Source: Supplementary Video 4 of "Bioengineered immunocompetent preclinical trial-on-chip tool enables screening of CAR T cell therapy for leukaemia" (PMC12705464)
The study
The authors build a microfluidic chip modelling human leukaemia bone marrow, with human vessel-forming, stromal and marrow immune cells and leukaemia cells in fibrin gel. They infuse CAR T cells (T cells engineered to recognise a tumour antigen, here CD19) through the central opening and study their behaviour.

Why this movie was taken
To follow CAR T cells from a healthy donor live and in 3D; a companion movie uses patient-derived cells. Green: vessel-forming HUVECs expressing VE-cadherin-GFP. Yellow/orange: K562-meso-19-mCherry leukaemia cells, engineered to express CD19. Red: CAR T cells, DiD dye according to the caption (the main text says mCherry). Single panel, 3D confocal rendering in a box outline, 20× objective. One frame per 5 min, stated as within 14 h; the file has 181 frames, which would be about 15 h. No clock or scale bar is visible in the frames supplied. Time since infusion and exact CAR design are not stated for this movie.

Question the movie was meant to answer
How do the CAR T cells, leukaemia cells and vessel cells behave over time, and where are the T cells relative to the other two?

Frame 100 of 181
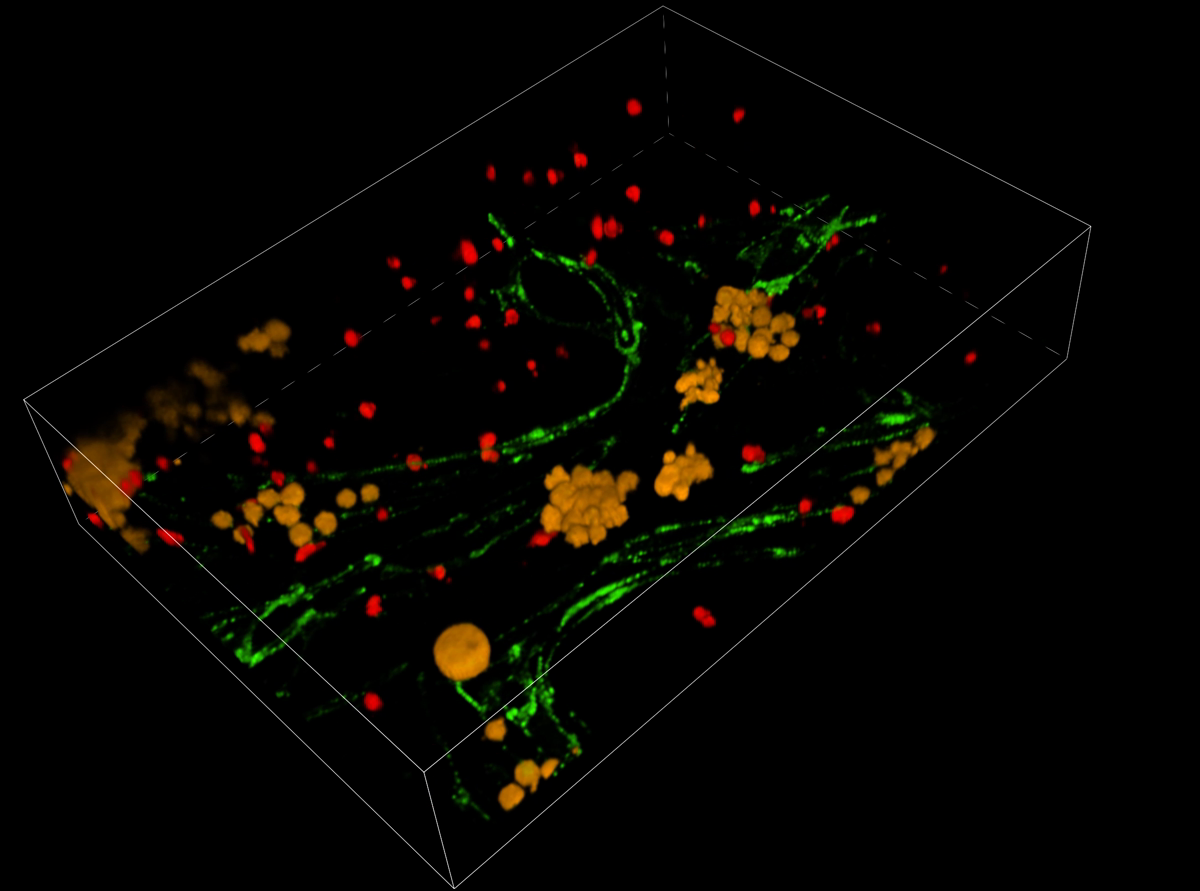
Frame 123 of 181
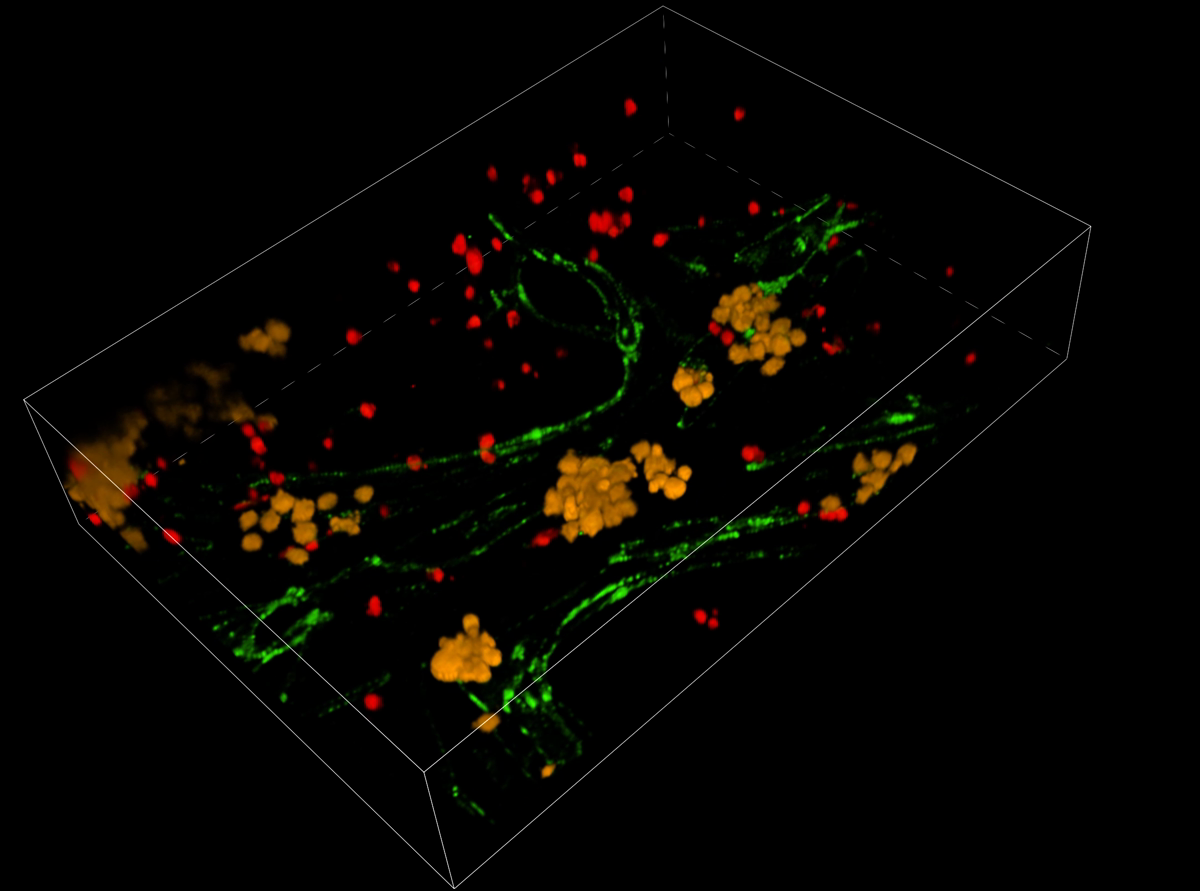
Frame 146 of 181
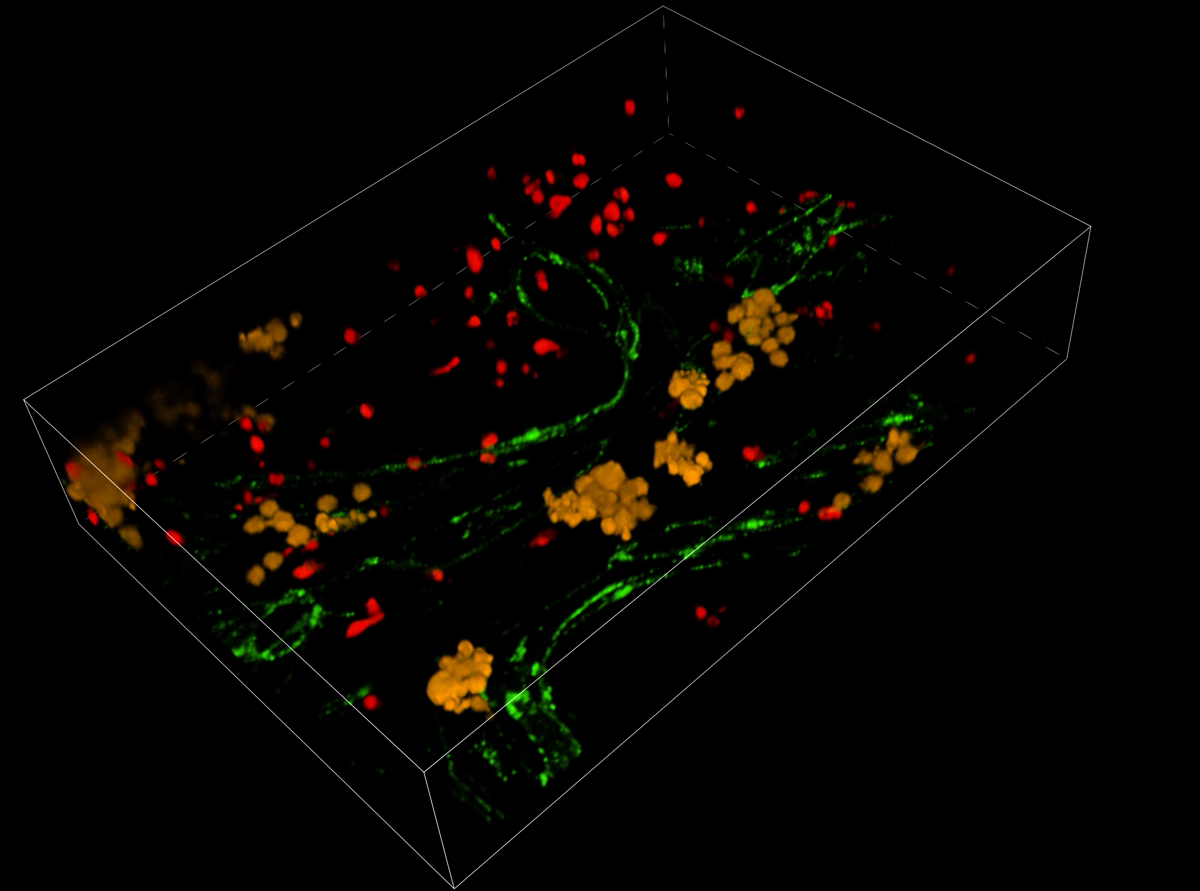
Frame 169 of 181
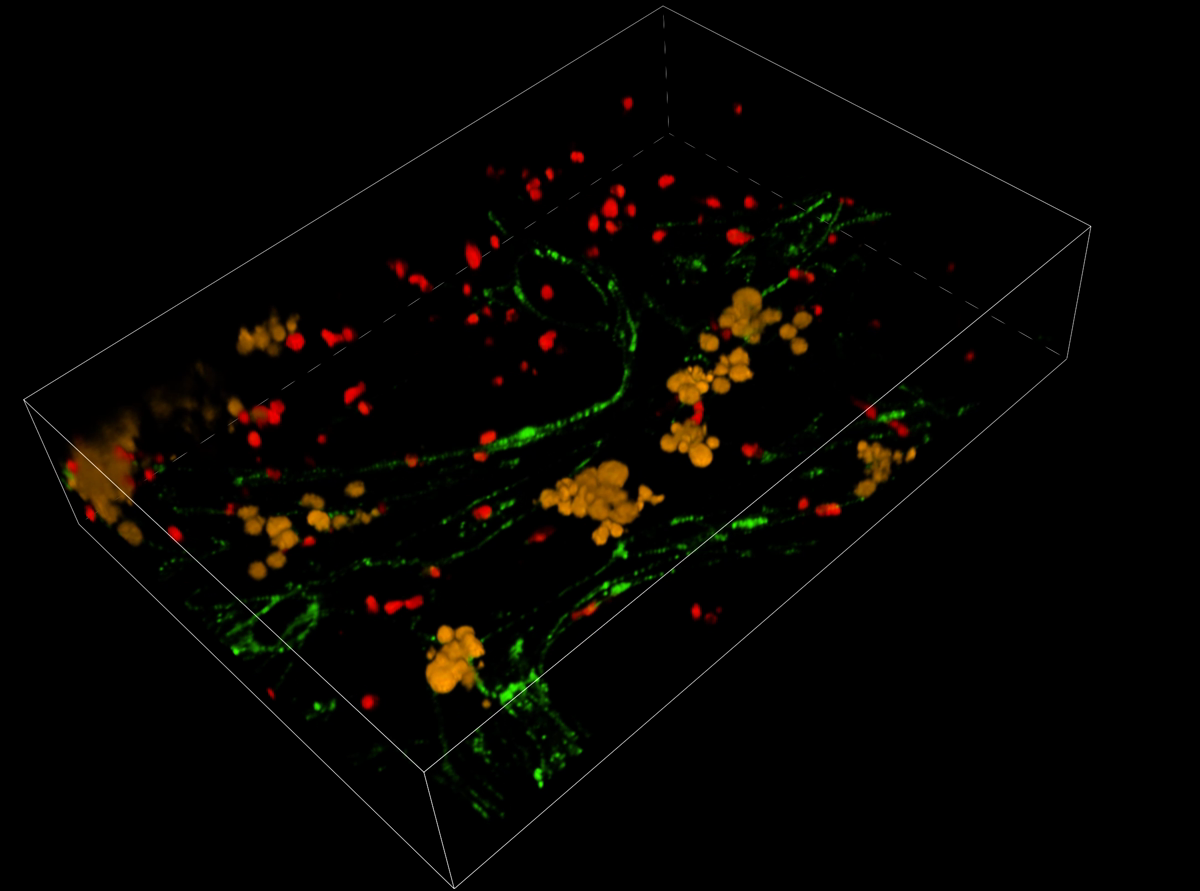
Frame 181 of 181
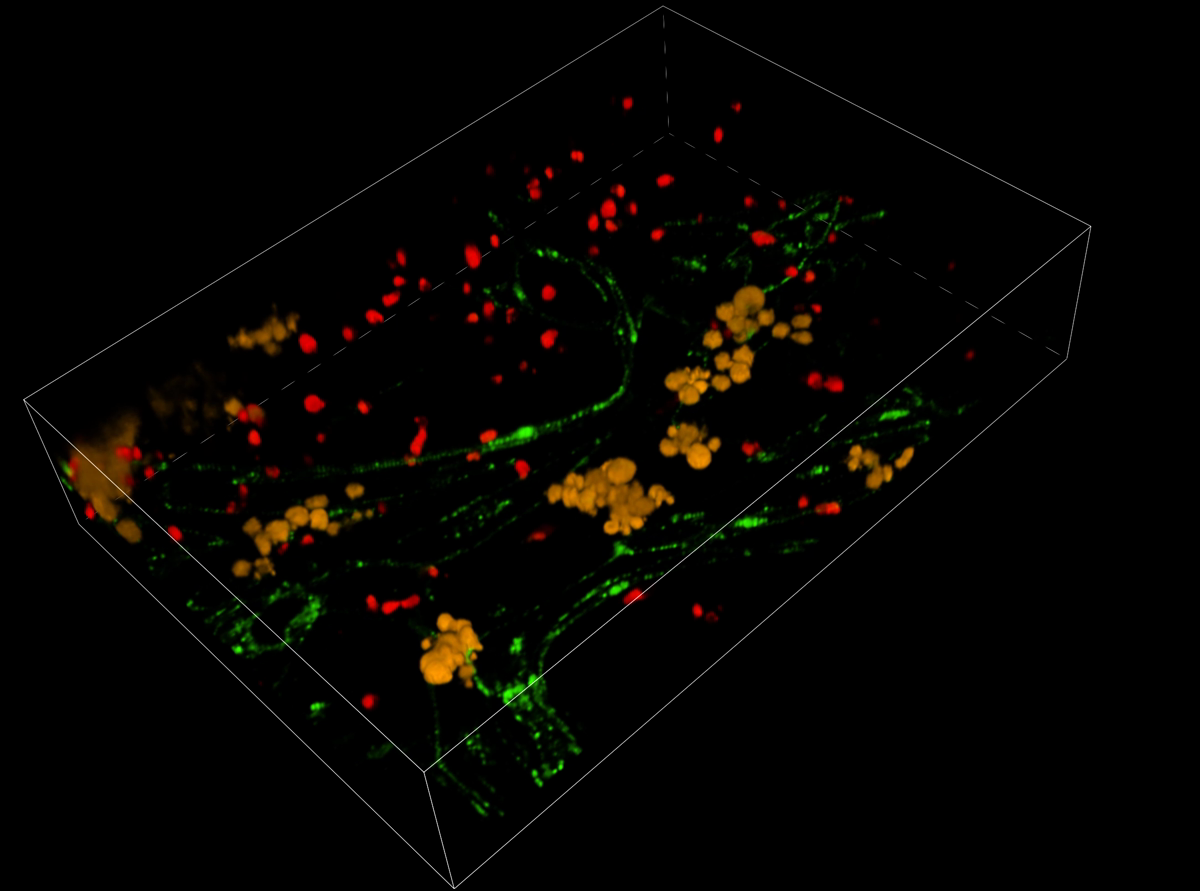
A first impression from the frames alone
One enlarged, smooth K562 cell stands out in each of several damaged clusters late in the movie. Seen: from about frame 155, a large smooth dome rises from the top of the central cluster, a similar large sphere sits at the top of the upper cluster, and by about frames 160-169 the group beside the central cluster carries one lobe larger than the rest. Their neighbours are smaller and knobbly. The notes mention only one, as swelling or overlap. Inference: repetition in three clusters makes chance overlap less likely. Candidates are oncotic or pyroptotic-type swelling before lysis, cell-in-cell engulfment, fusion, or endoreplication. The last three would also offer an origin for the giant cell present at the start.

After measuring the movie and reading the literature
Smooth blobs among dying leukaemia cells, mostly ordinary
Three smooth round bodies stand out late in the movie, but one is a rounded-up piece of broken cells, one was already there over an hour earlier, and only one of the three became abruptly larger, which overlap with a neighbour or ordinary swelling of a dying cell could explain.

The tests that would decide cause (raw stacks, death dye, nuclear label, two leukaemia colours, a movie without CAR T cells) cannot be run. What can be tested is whether three clusters show the same event. They do not: abrupt enlargement is seen at 1 of 3 sites, slight growth of a remnant at 1 of 3, and no measurable growth at 1 of 3.

Beside the central cluster, three cells start blebbing around frames 75-105. The later smooth lobe is a piece of this debris: irregular at 144-153, round by 155. Its radius rises from about 11.3 to 12.6 px by 181, while one adjacent small sphere shrinks slightly. It is only as large as an ordinary intact cell of the same trio, and smaller than the trio's largest (by eye). It stands out because its neighbours have fragmented.

In the central cluster the dome is visible by 136-142, before the stated onset, and is about as wide then as at the end (by eye; fits failed).

In the upper cluster something changes. A body of 10-11.6 px reads 14.9 px one frame later (153-154) and is about 16% dimmer. Ordinary cells there measured 8.6-10.5 px in five fits. But the silhouette rises only about 8%, one frame before the step, against up to 26% for a lone swelling sphere, and the new sphere covers the old one plus a neighbouring lobe. Overlap, rounding of a lobed cell, fusion, or swelling remain open. Arc fits suggest further growth to 16.9 px, but outline width stays 29-31 px, so I do not claim it. A T cell touches or overlaps it at 155, after the step. A large smooth cell was already in this cluster at frame 40.

The giant body gains no origin from this: it is steady at about 28 px, then breaks into blebs at 107-109. The one giant in Video 5 also breaks up, around 119-125, with a smooth lobe bulging out, so smooth lobes can also be blebs.

The plain account is ordinary killing seen in a surface rendering: blebbing, rounding of remnants, some swelling, overlap, and pre-existing size variation. Late volume increase after T cell attack on leukaemia cells is published (PMC9043813), as is blebbing followed by ballooning (PMC5216131). The searched source text, the supplement, Fig. 2 and Extended Data Fig. 3 do not mention enlarged cells; the remaining figures were not opened. Raw stacks of the upper cluster at 150-158 would separate overlap from swelling.

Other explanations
(a) Primary pyroptotic or oncotic ballooning of an intact cell; possible in 1 of 3 sites (upper), about 15%. For: smooth outline, one-frame step, dimming, about 8% larger silhouette. Against: silhouette rises far less than a lone swelling sphere would give and one frame too early, later growth not confirmed by width, no lysis by 181. A T cell is seen apart at 154 and touching or overlapping at 155, so visible contact does not precede the step; only 1 event, and T cells hidden by the rendering are not excluded.

(b) Overlap, rotation or two neighbours drawn as one, upper step; about 45%, compatible with the main account. For: sphere centre shifts about 5 px onto the neighbouring lobe. Against: clean circle for 27 frames, dimming.

(c) Fusion of two cells, upper only; about 6%. For: ground of two lobes becomes one circle, neighbour no longer distinguishable. Against: dimming is not expected; no label to test it.

(d) Cell-in-cell engulfment; about 3%. No vacuole or inner cell seen, though the surface rendering can hide one.

(e) Endoreplication; about 1% for new growth (a one-frame step, or growth of a dead fragment, is too fast). For pre-existing large cells it is untested.

(f) Origin of the giant body: 0 of 3 bodies gives support. The giant is r about 28 px and steady at 65-107, then breaks into blebs.

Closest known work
Nearest: PMC9043813 (opened at keyword passages). Human cytotoxic T cells kill NALM6 leukaemia cells by primary necrosis, by apoptosis, or by apoptosis then secondary necrosis with increased cell volume. Same: leukaemic target, T cell attack, swelling of the target at a late stage. Differs: caspase reporter and sudden fluorescence loss, not CAR T, not K562, not a 3D chip. Left as new: nothing established; only the setting.

PMC5216131 (opened at keyword passages): blebbing followed by membrane ballooning when caspase-3 cleaves DFNA5/gasdermin E; small apoptotic bodies only without it. Differs: drug or virus trigger, macrophages and 293T.

Not opened, search summaries only: PMC8720079 and PMC6288192 (gasdermin E in secondary necrosis), PMC11269155 and PMC9957731 (polyploid giant cancer cells).

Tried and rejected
Late growth of the upper body (14.2 to 16.9 px by arc fit) was dropped as a claim, because its outline width stays 29-31 px; the last fits may take in a gap beneath the sphere. A statement that the silhouette was unchanged was narrowed: it rises about 8% at frame 153. The silhouette also varies later (877 px at 170 when the component splits, 1240 at 176, 1112 at 181), so it is not a volume measure. A backward inscribed-circle track of the satellite lobe failed before about 154. The first circle tracking jumped to whole groups and was discarded except for the small control and low-residual frames. Central-dome fits failed or had high residuals, and satellite early-cell fits failed, so those sizes are by eye. No splice or jump was found at 153-154; saturation was about 0.2-1% of orange pixels.

